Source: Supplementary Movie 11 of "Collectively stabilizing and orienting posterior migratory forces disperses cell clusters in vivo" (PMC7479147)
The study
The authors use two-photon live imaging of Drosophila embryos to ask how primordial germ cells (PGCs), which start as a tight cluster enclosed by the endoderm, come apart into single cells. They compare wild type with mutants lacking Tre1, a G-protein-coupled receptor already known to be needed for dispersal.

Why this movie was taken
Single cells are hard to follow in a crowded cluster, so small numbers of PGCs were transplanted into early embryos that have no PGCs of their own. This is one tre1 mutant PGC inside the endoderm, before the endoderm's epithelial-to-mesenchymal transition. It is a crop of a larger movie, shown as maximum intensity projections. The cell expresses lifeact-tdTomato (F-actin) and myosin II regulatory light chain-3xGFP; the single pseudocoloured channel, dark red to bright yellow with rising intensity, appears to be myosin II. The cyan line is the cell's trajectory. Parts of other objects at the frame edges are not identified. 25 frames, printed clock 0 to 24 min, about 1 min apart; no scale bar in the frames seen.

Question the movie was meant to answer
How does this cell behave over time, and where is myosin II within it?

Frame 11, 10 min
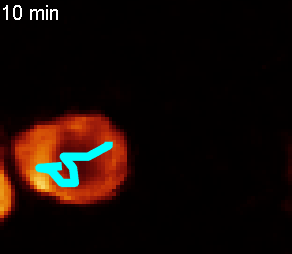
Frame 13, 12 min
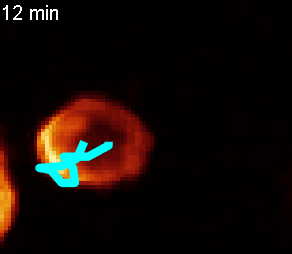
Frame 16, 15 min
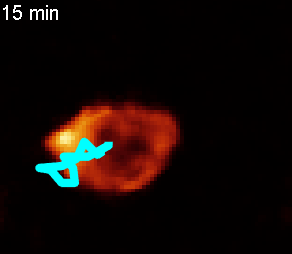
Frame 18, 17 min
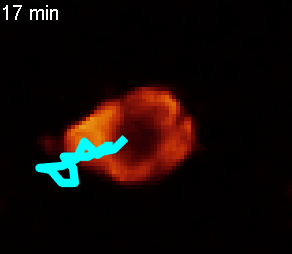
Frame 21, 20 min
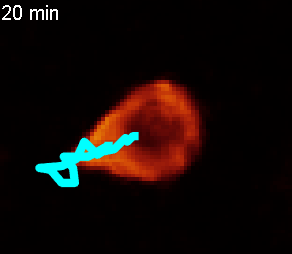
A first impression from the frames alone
The rear tip stays at nearly one place for about six minutes, then recoils. Seen: from 12 to 18 min the rearmost point moves little while the front advances and the body stretches into a cone. The spot at 17 min and the tail tip at 18 min lie close to where the tip was at 15 to 16. Between 18 and 19 min the end draws in by about a quarter of a cell diameter, after which the cell gains little ground. The notes mention slow tip retraction and suggest adhesion, but not that the same site may hold from 12 min, before the taper forms. Inference: an anchor at the rear would keep the myosin pole in place, which could explain why this rear lasted longest, and loss of the anchor would precede its loosening and the flip at 23 min. Rear adhesion would then stabilise polarity while slowing escape. Adhesion is not labelled, and tissue drift is not removed.

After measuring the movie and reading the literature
Germ cell's trailing tip lags, then pulls in
In one mutant fly germ cell the thin rear tip lagged almost in place for about six minutes and was then drawn in, but the main rear of the cell kept moving and its myosin had already weakened, so nothing here shows that a stuck tip kept the cell pointed one way.

Missing first: the tests the idea needs, tip motion against labelled endoderm, E-cadherin in this cell, tail cutting and a count over many cells, cannot be run on these files. Everything below about the mutant rests on one cell, one lag and one pull-in.

The movement is real. From 12 to 18 min the tip of this tre1 germ cell crept about 1.7 um while the front advanced about 5.2 um, and between 18 and 19 min the tip drew in by 2-3 um with no front advance. Elsewhere in the movie both edges move together, so the tracking can tell a lag from whole-cell movement. But only the thin tail lags: with it removed, the body rear advances 36 px against 51 for the front. After 18 min the drawn track may hide part of the tail, and the blunt rear at 12-14 min is not shown to be the same site as the later tip.

The proposed cause is not supported. Rear myosin appears at 10-11 min, before the slow phase, peaks at 12 and falls from 16 min, before the tip pulls in; six choices of cortex depth and sector give the same course with the tail excluded. Speaking the other way, the ratio recovers partly at 19-20 min and the flip comes at 23 min, after the pull-in, so a late effect of release on the flip is not excluded. Retreat of the body rear overlaps the myosin fall, and their order is unresolved at one frame per minute.

In wild type, 2 of 5 other movies opened show a held tip followed by a pull-in (Movies 10 and 16); the two cells of Movie 3 do not. In Movie 10, the 1 cell where myosin could be followed, the rear stayed bright after the tip drew in. That cell has Tre1, so it does not settle the mutant case. There is no independent tre1 repeat.

What holds the tip, if anything, is unknown. Other objects in the parent movie moved -16 to +38 px without a shared direction, and the cell touched or nearly touched a neighbour shortly before, so a contact remnant is possible.

The paper describes such tethers and tails in separating wild-type cells and transient rear E-cadherin in tre1 cells. Figure 4c skips 12-23 min, and Figs 1, 3, 6 and 7 do not plot a tre1 tail. A later paper reports E-cadherin foci that appear to anchor crossing germ cells; another explains rear myosin by cortical flow.

Verdict: a real lag and retraction, one new case of a known tail behaviour; the anchor-stabilises-polarity claim is not supported.

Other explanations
1. Rear anchor keeps the myosin pole in place and its loss causes loosening and the flip (reader's reading), about 8%. For: the long-lived rear coincides with the lag, and the flip does follow the pull-in by 4 min. Against: pole precedes lag, fades before pull-in, body rear moves. In 1 of 1 WT cell where both could be measured (Movie 10), rear/front myosin stayed 1.6-2.3 after the tip drew in. That cell has Tre1, so it does not exclude the idea in the mutant. The tests that would settle it (tip against labelled endoderm, E-cadherin in this cell, laser cutting, many cells) cannot be run on these files.
2. Tissue drift makes the tip look held, about 15%. In Movie 9 from 12 to 18 min the target moved +29 px in x and others +27, +38, +7, -16: no common vector, so substrate motion is unknown.
3. The tail is a leftover of contact with the neighbouring germ cell at 7-10 min, when their masks touch or merge, about 25%, overlapping the best explanation as one way to make a tether. For: WT Movie 10 shows two neighbours joined by a tail. Against: no thread visible at 12-14 min.
4. Overlay or projection hides part of the tail, about 10% for recoil size; does not explain the lag.

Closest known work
PMC7479147 (source, opened) is nearest: tethers and trailing tails in separating WT PGCs. Same: tail stays behind, then detaches or is drawn in. Different: a lone tre1 cell, and tail timing against myosin, are not described.
PMC13273321 (opened by keyword): transient E-cadherin foci appear to anchor Drosophila germ cells as they cross the gut, and adhesion has an optimum. Same idea of anchoring; different stage, and no myosin-pole lifetime in passages read.
PMC9473612 (opened by keyword): PGCs use global cortical flow with rear contractility; such flow is described as relatively independent of adhesion and able to maintain polarity. Explains rear myosin without an anchor; no tail pinning in passages read.
PMC3523968, PMC3808352 (abstracts only): attached tail that lags then detaches in a model; uropod retraction through RhoA/myosin.
Left as new: one lagging tail in one isolated tre1 cell and its order relative to myosin.

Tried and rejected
Drift removal from other Movie 9 objects: no shared vector. Rear-lifetime comparison in the other tre1 cells: masks broke up (areas down to 811-1313 px), values not used. My first reading that Movie 3 tails stay put was wrong: tip and body travel almost equally in one cell and 0.69 to 1 in the other; withdrawn. My first statement that polarity fades to near zero was too strong: 18 min is a dip with partial recovery at 19-20 min. A first tail-free myosin script crashed at 12 min and was rerun with a filled mask. Inpainting cyan shortens the recoil (20 against 29 px). Movie 17 is too crowded.

